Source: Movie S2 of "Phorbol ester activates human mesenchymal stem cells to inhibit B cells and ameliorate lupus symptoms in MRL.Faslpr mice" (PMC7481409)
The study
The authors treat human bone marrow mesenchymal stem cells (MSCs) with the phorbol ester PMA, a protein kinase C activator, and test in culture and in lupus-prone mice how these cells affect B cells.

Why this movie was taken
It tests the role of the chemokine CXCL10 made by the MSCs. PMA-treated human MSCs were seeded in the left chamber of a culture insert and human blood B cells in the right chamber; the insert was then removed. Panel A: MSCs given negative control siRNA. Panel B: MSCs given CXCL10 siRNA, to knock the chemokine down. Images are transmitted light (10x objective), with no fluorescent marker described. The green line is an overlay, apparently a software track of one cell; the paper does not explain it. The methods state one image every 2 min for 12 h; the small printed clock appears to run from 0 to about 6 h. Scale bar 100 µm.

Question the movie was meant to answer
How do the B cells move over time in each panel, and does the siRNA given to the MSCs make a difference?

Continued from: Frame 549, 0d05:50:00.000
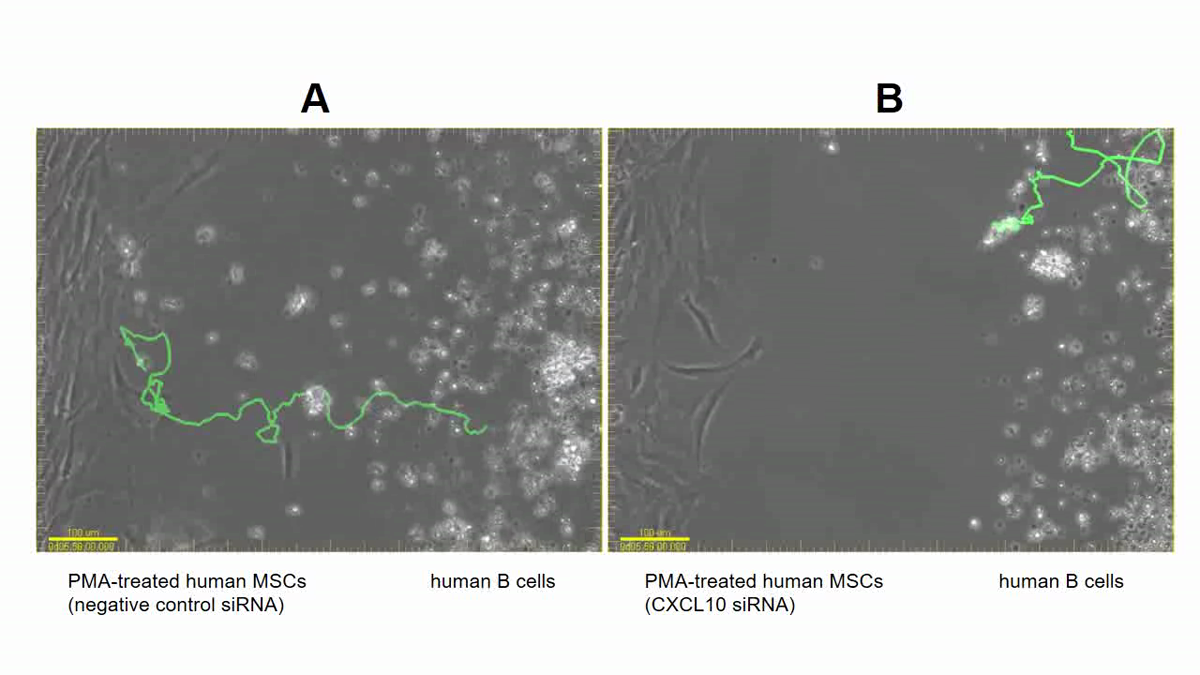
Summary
Adherent PMA-treated MSCs face loosely attached B cells across a gap. MSC-secreted CXCL10 probably biases B-cell crawling through CXCR3; neither molecule is visible here. The opening image, whose printed clock reads 6 h, previews the end; at 0:02 both B-cell fronts lie about 450–500 µm from the MSCs. Times here follow the printed clock, which ends at 5:58.

With control siRNA, single B cells start crossing by 0:50, followed by clumps from about 2:22. They advance in bursts separated by pauses and sideways turns. The tracked cell comes within about 50 µm of the MSC sheet by 3:18, touches its edge near 5:22, then stays nearby while still moving. B cells and clumps in the mid-gap rise from about 5 at the start to about 40 at the end.

Facing CXCL10-silenced MSCs, B cells also move, cluster and separate. One cluster comes within about 110 µm of the MSCs near 3:14, wanders beside them until about 4:18, then falls back to the front by 5:06. The tracked cell crawls through the seeded zone from about 3:42, joins the foremost clump at the front by about 4:40 and goes no further. Cells and clumps in the gap peak at about 8 near 3:34 and fall to one or two.

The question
The movie answers this partly. In both panels B cells move, at similar single-cell speeds of about 3–6 µm/min, but the lasting outcome differs: control cells accumulate in the gap and beside the MSCs (compare 2:22, 3:58 and 5:58), whereas facing silenced MSCs most remain at the front and entrants return (3:58 against 5:06). This supports CXCL10 as a guidance or retention cue rather than a requirement for movement. Causation is not settled: this is one field per panel, with apparently one chosen track each, sparser silenced MSCs, a few control cells already in the gap early, and a few silenced-side clump jumps near or above 20 µm/min that may include drift. Neither chemokine level nor CXCR3 was visible.

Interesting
B cells repeatedly aggregate and disperse in both panels, so this probably does not depend on MSC CXCL10. In other work, human B cells at high density form clusters and exchange members without MSCs (PMC5895587). Carried-over PMA might add to this by activating the integrin LFA-1. I am sure of the clumping, unsure of its cause; LFA-1 blockade and a PMA washout series would test it.

The tracked control cell stays near the MSCs from 3:18 while still moving, and turns back in the last minutes. This could mean a flattened gradient, receptor desensitization or contact-based retention. Confidence is moderate, from one cell; many tracks, CXCR3 imaging and a CXCR3 blocker added after arrival would help separate these.

MSCs in both panels extend spindle-shaped cells into the gap, clearly by 4:10, and an isolated spindle cell enters the control gap across the field edge from about 4:18. The MSCs may therefore be closing the gap and moving the chemokine source. I am fairly sure of the extension, less sure of that cell's origin. Labelled MSCs, matched for density and imaged with and without B cells, would test it.

